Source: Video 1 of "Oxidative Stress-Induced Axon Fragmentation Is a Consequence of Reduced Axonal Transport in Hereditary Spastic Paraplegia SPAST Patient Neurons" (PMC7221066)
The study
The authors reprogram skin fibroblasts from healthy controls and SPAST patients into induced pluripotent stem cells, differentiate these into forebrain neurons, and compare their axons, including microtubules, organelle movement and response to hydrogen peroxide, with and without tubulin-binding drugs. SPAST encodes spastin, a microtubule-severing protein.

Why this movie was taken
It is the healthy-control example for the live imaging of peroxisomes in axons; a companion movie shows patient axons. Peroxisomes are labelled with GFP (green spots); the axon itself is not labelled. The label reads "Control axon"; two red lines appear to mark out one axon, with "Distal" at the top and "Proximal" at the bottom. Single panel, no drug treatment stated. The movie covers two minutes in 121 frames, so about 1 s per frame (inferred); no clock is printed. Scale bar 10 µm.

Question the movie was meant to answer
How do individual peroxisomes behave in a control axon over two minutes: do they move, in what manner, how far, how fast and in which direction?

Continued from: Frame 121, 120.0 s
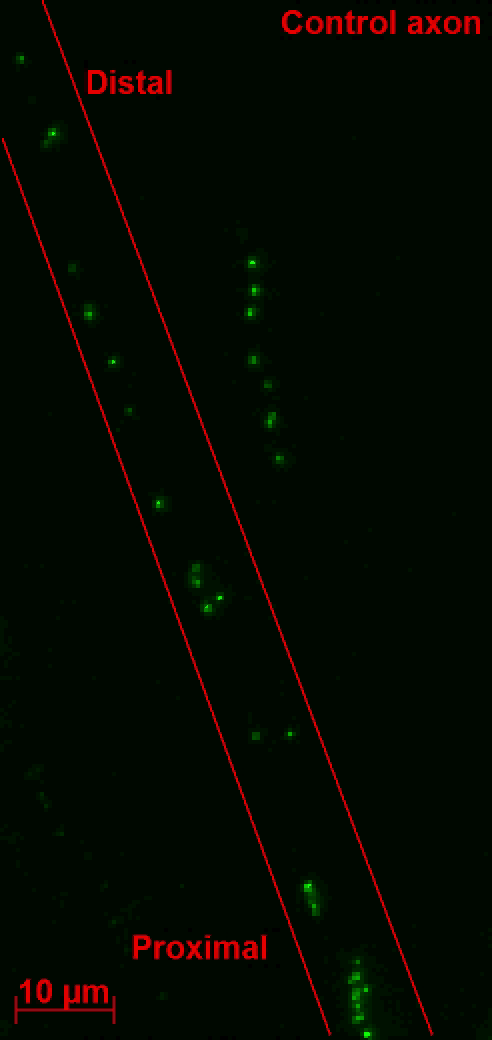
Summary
Control axons distribute peroxisomes by keeping most in place and carrying a few along microtubules. Probably kinesin drives distal runs and dynein proximal ones; neither motors nor tracks are labelled. Several peroxisomes spaced along the axon stay within about a micrometre of their starting sites from 0 to 120 s.

Early traffic was mainly proximal: one probable traveller covered about 26 µm by 25 s in runs and pauses. Opposing peroxisomes met near 26 s, most simply passing. Distal runs followed, about 18 µm from 31 to 43 s and about 33 µm from 51 to 66 s. The latter was probably a tandem pair: at 61 s a dimmer companion dropped off and turned back. After the runner entered the distal cluster, two peroxisomes left distally; one went out of view around 77 s and the other reversed and rejoined the cluster. From the early 80s, a peroxisome, probably the one that had turned back, ran proximally, nearly 80 µm by 120 s if one organelle made every run. Others crept, paused or reversed. Groups loosened and tightened as separate organelles jostled; no fusion was demonstrated.

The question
Most peroxisomes stay parked or shift about a micrometre, while a few move in both directions. Movers alternate runs, typically 1–3 µm/s, with creeping near 0.25–0.7 µm/s and pauses; some reverse. Displacements range from a few micrometres to tens, perhaps nearly 80 µm.

The movie answers this partly: manner, direction and approximate speed are clear, but total distances depend on identities lost during overlaps. Best evidence is the frames at 0–5 s (proximal run), 31–43 and 51–66 s (distal runs), 54–58 and 74–79 s (reversals) and 82–111 s (long proximal run). With one axon and no patient comparison here, it gives no population rates and cannot show spastin's role.

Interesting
Moving peroxisomes repeatedly get past parked ones, which stay in place (20, 33, 51–66, 82–96 s). Parallel microtubules or side-stepping could allow this. I am fairly confident of passing overall, less of each case, since exchange is possible. Photoactivating single peroxisomes and labelling microtubules would test it.

Peroxisomes probably travel in company. Three mid-axon peroxisomes merged at 27 s but only two spots emerged, and the one that moved shed a dimmer spot at 61 s. The split is clear; whether two organelles shared a track or one divided is a guess. A membrane marker at higher resolution would tell.

Certain sites retain a peroxisome throughout, suggesting tethering, perhaps to ER or cytoskeleton. Retention is clear; its cause is a guess. In hippocampal neurons, extra ACBD5 cut long-range peroxisome movement by about 70%, apparently independently of VAPB (PMC6307868). Depleting ACBD5 while imaging ER and microtubules could test it.

Peroxisomes in the row outside the marked axon shift at most a micrometre or two, with no long runs. That neurite could differ in motor activity, microtubules or identity, or two minutes may miss rare runs. I am confident of the low movement, unsure of the reason. Longer imaging with axon and dendrite markers would help.

